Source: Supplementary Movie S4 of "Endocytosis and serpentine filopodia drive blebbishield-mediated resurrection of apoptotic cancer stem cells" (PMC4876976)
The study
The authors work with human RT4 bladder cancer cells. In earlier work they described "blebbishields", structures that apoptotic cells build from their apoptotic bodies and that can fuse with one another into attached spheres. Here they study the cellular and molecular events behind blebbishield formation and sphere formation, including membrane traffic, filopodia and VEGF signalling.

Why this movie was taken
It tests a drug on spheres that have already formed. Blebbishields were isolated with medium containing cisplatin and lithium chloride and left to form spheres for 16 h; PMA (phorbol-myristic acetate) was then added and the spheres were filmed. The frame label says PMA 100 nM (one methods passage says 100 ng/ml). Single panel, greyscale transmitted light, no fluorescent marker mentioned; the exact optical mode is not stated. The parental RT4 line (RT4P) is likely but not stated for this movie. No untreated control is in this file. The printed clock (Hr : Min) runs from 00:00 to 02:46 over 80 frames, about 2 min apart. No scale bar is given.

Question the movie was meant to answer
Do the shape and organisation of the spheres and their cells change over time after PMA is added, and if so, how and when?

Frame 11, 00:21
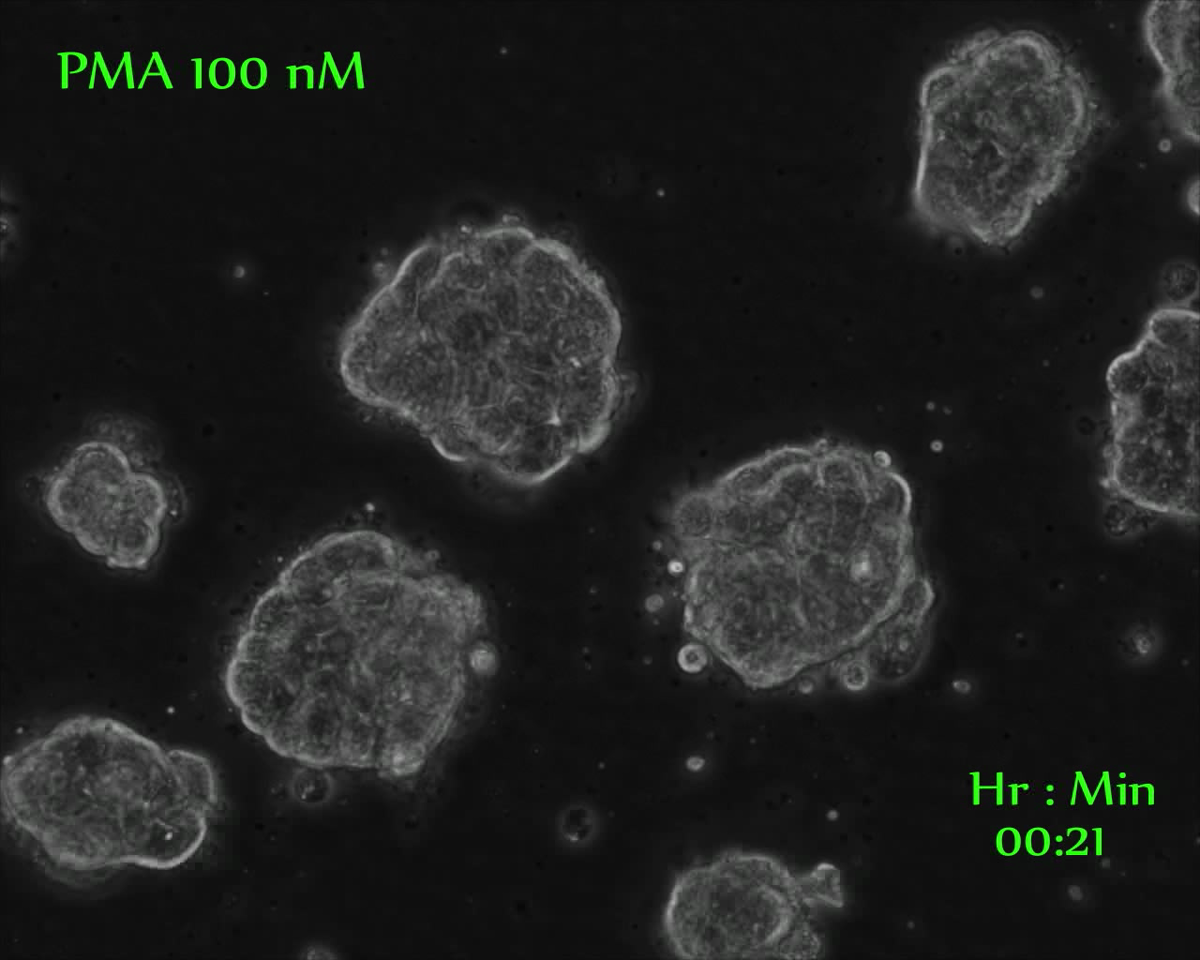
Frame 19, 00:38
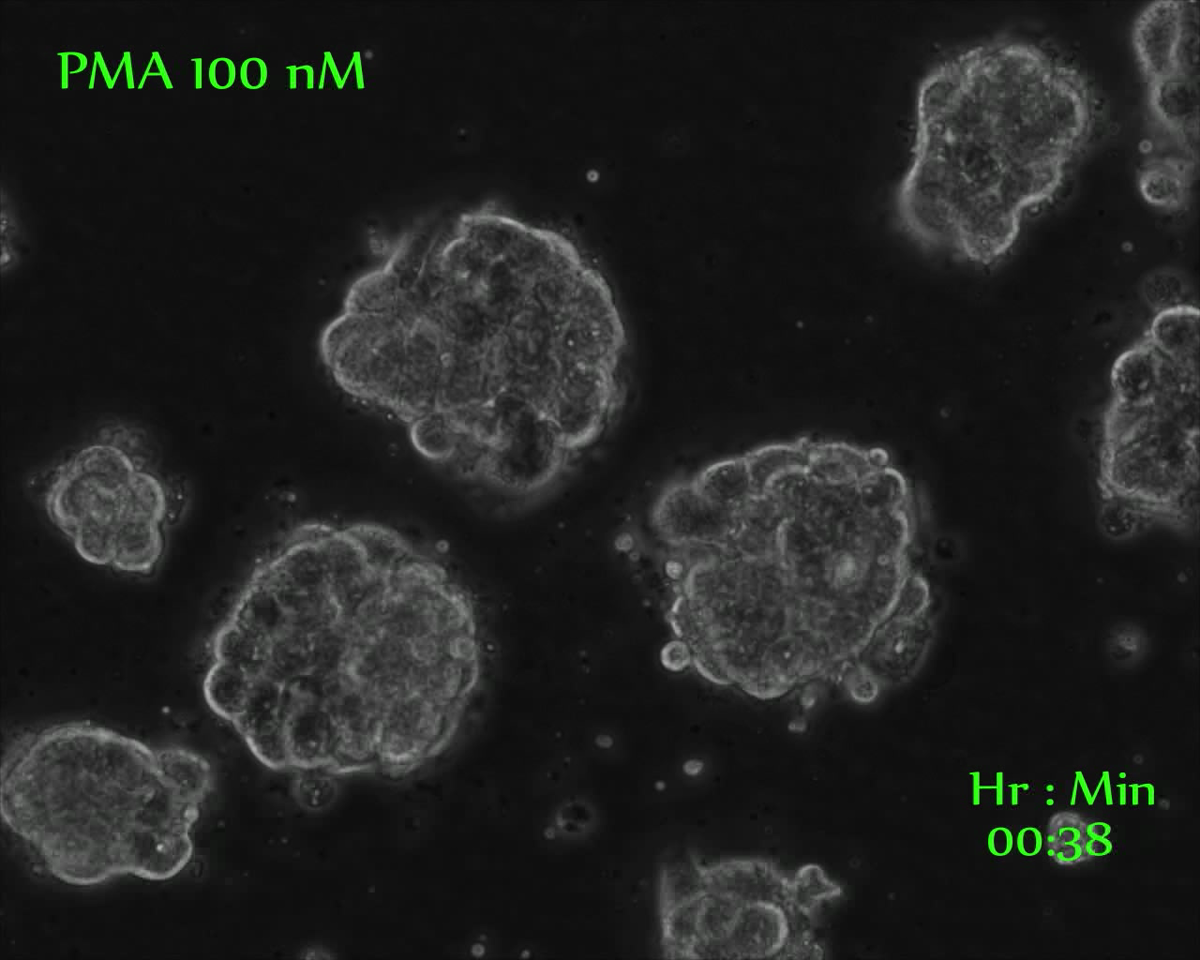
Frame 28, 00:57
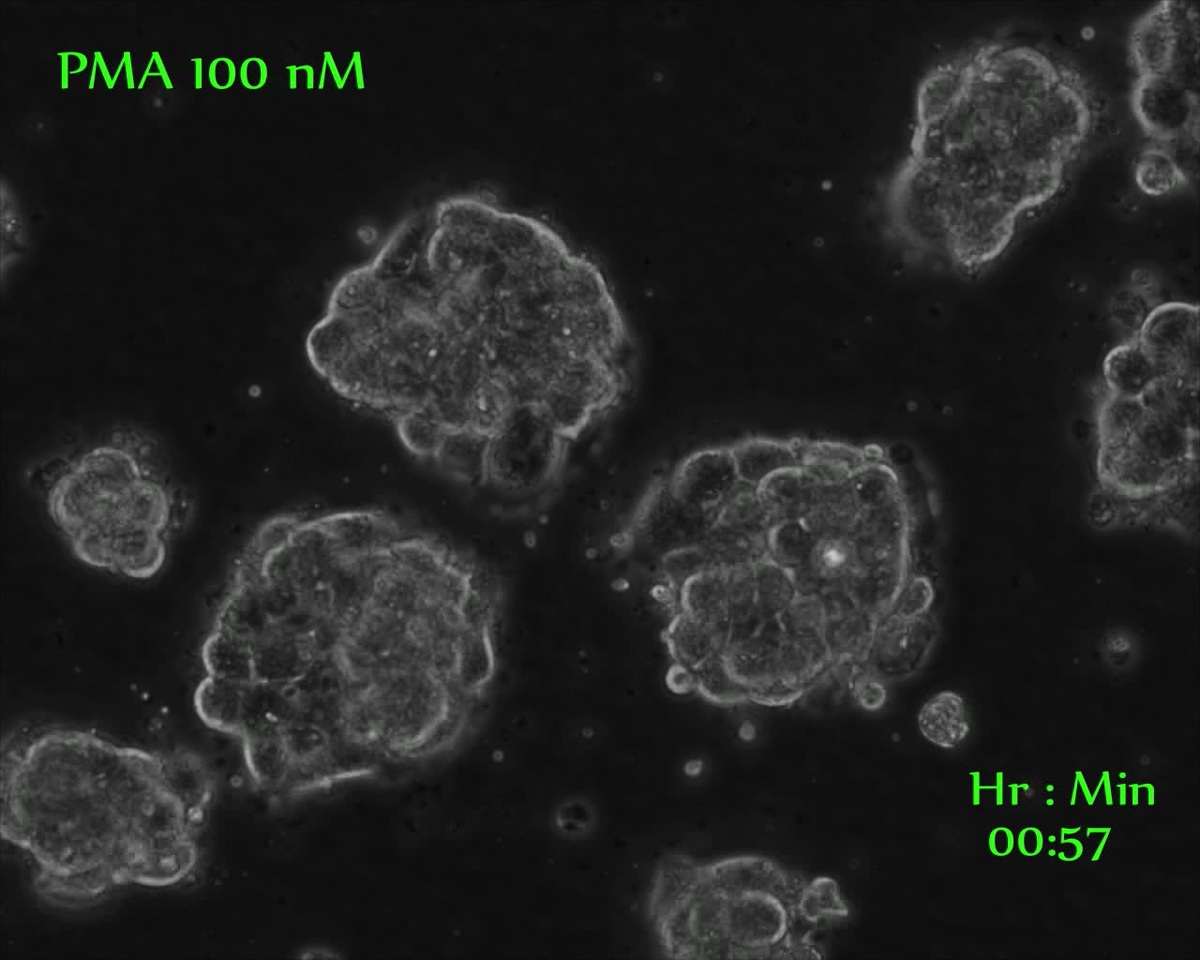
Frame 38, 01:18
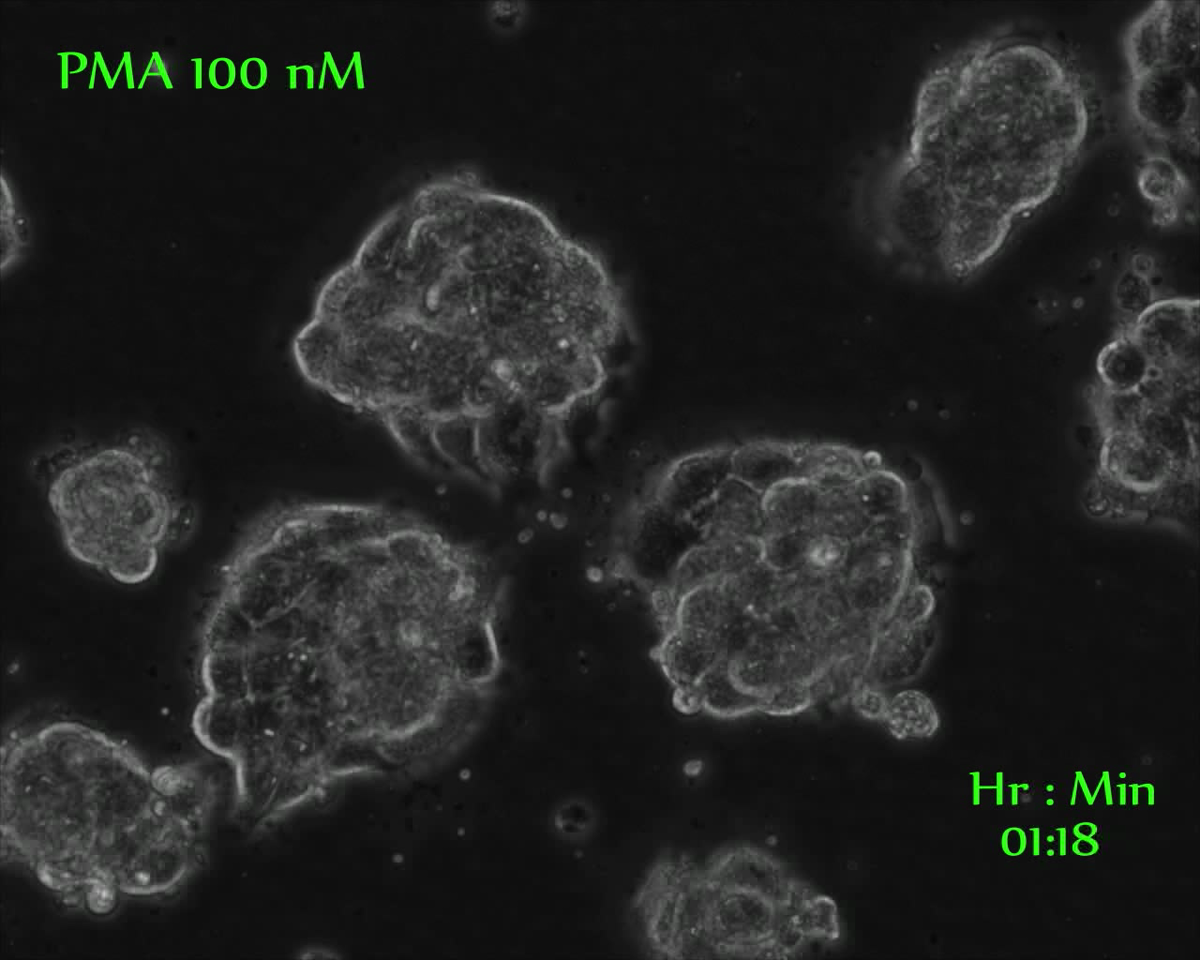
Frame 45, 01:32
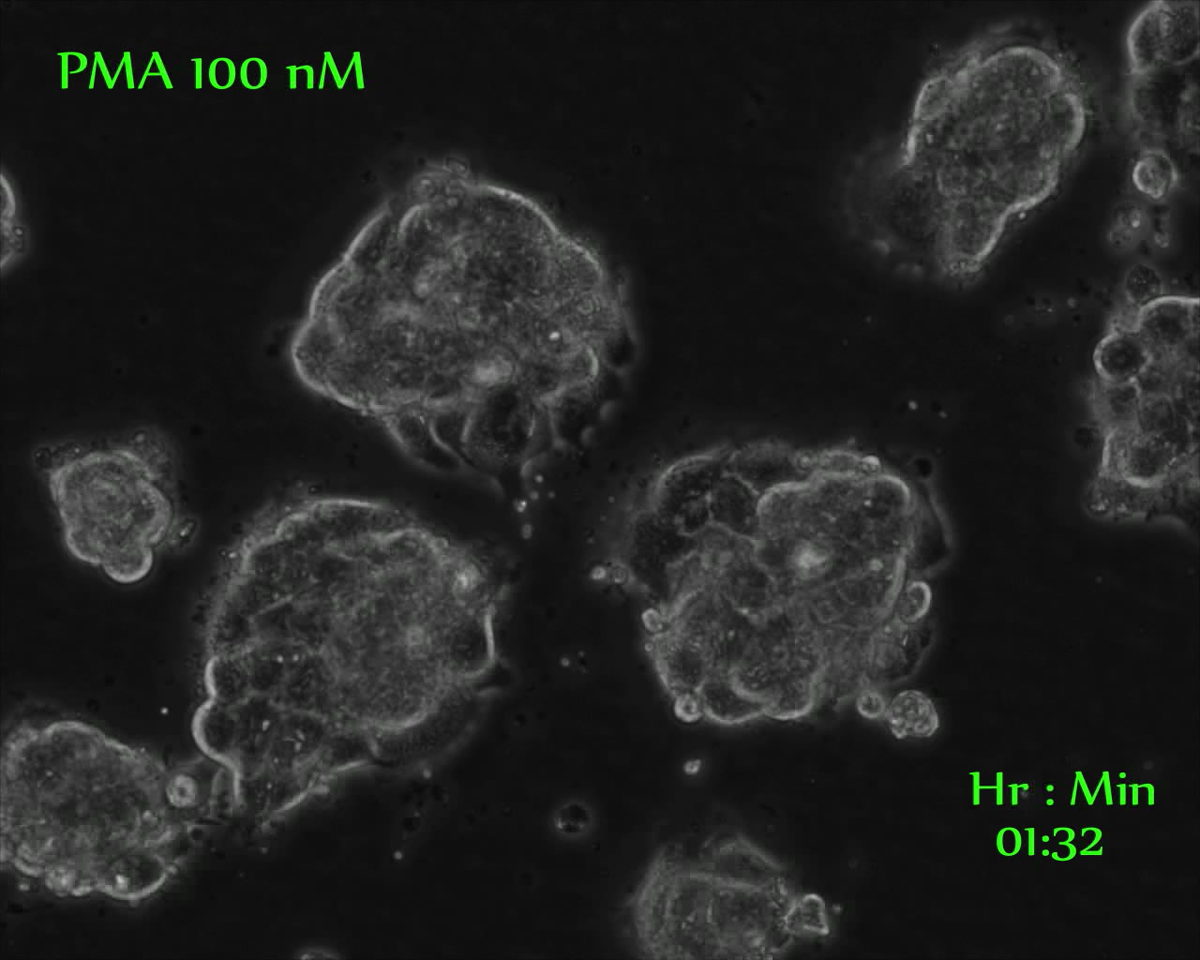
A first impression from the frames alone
The same edge cells first round up and then flatten, suggesting a two-phase response. Cells on the lower rim of the upper central sphere bulge from about 00:19 and are nearly spherical by 00:38. From about 00:57 to 01:03 the same region becomes a low-contrast fringe divided by ridges. The right central sphere's lobe follows a similar course. Phorbol esters can raise contractility and loosen junctions, and can also promote protrusion. A switch from cortical tension to spreading within the same cells is the inference. Simple spreading after attachment would not obviously need a rounding phase.

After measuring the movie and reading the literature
Sphere edge cells bulge, then appear to flatten
After the drug PMA is added, 4 of 9 edge sites checked on clumps of cancer cells bulge and later look flat, but a blurred skirt accompanies the bulge in two of the three that could be read, so a general switch from rounding to spreading is not shown.

What the claim needs comes first: a vehicle movie, basal imaging and a contractility inhibitor. None is available, so neither PMA as the cause nor a change in tension can be tested here.

The first reader saw edge cells of PMA-treated RT4 spheres bulge and then become a low-contrast fringe, and inferred a switch from cortical tension to spreading in the same cells.

The visible change is real in part. Frames 7-45 are continuous; refocus-like jumps come only at 46, 72 and 78. Four of nine edge positions, on three spheres, bulge and later lose contrast. The clearest is a small cell on the lower rim of the upper sphere, whose bright margin advances to frames 16-18 and then fades. The change is not general: a cell on the left sphere is still round at frames 45-46, and the large lower-rim cell is a dome that stays rounded between two ridges to about frame 38.

A common order is not supported. I measured the dim skirt outside each cell's bright rim. Under the large cell it is already 28-34 px wide from frame 3, before the bulge, and looks specked rather than smooth. On the upper-right sphere it grows from 9-11 px to 27-30 px at frame 13, as the bulge forms, and the refocus at frame 46 reveals a flat-looking cell there. In the small cell it widens only at frames 16-22, after bulging began, which fits the first reader's order. The fourth cell is hidden by debris. So one of three readable cells has rounding first.

Other results also weaken my reading. An edge of the left sphere that was not scored as flattening has a 20-45 px skirt, so part of the signal may be halo or a lower cell layer; two further comparison edges are mostly 12-24 px. The 12-17% growth in silhouette between frames 7 and 19 includes the bulges. I therefore infer, at about 55%, that doming and basal extension overlap and that a single focal plane makes them look sequential. Whether skirt and dome are one cell is unknown.

The sphere without PMA in movie S1 forms no sheet-like fringe in the frames viewed, but it is not a matched control.

The source paper reports the outcome and shows end-state stills in Figure 4d, not the order; Figure 7 is a schematic. PKC activators are known to round carcinoma cells through myosin II and ROCK-II, and rounding before spreading is known in smooth muscle cells. What remains is a modest new setting, best settled by confocal side views with vehicle and ROCK-inhibitor arms.

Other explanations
1. True two-phase response, contractility then protrusion in the same cells (about 25%). For: A1 shows bulge before skirt; PKC activation rounds HPAF-II cells through myosin II. Against: A2 and D1 do not show that order; B1 stays round to frame 46; tension unmeasured.
2. Neighbour replacement: round upper cells retract and lower cells show in the fringe (about 15%). For: the lower rim radius of A falls from 141.5 to 96 px, frames 19-45, while the skirt widens. Against: A2's dark body can be followed between its ridges.
3. Focus drift or optical halo alone (about 5%). For: single plane; halo-like skirt of 12-24 px at comparison edges; early drift. Against: no jump in frames 7-45, sharp margins elsewhere, and an independent flat cell revealed at D1.

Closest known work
Nearest: PMC2685374 (opened, passages). PKC activators OI-V or TPA disassemble junctions in HPAF-II carcinoma monolayers; rounding with OI-V, myosin II and ROCK-II dependence. Same: PKC-driven loosening and rounding. Differs: monolayers examined by staining after hours, no later spreading in the passages read. Left as new: the live time course of edge-cell bulging and fringe formation in attached RT4 spheres, without mechanism.
PMC3978357 (opened, passages): 100 nM TPA shrinks HeLa cells expressing PKC-gamma in 30-60 min; no spreading read.
PMC5088226 (opened, passages): smooth muscle cells round up and then spread in serum; the order is known there, over days, without PMA.
PMC12442610 (not opened, search text only): RAB5A-driven wetting of breast spheroids.
PMC4819220 (word search, no PMA match): same group's topic of PKC-zeta in blebbishields.
Ten searches gave no PMA-treated spheroid with this order; that is a limited negative.

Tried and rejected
Whole-sphere solidity and roughness as a rounding score: contaminated by debris and merging segments (B roughness jumps from 4.4 to 17.1 at frame 22). Same score on S1: too noisy, 4.9-16.2. Frames 1-6 as contraction: drift and focus settling. Skirt as a specific marker of cells that will flatten: rejected, since B's upper-left edge also has it. Skirt lines for C1 and B1: contaminated, not used as evidence. Earlier sector halo comparison at frame 7 (27 against 24 px): too small to carry the argument. Single-cell curvature was not measured; cells were scored by eye.

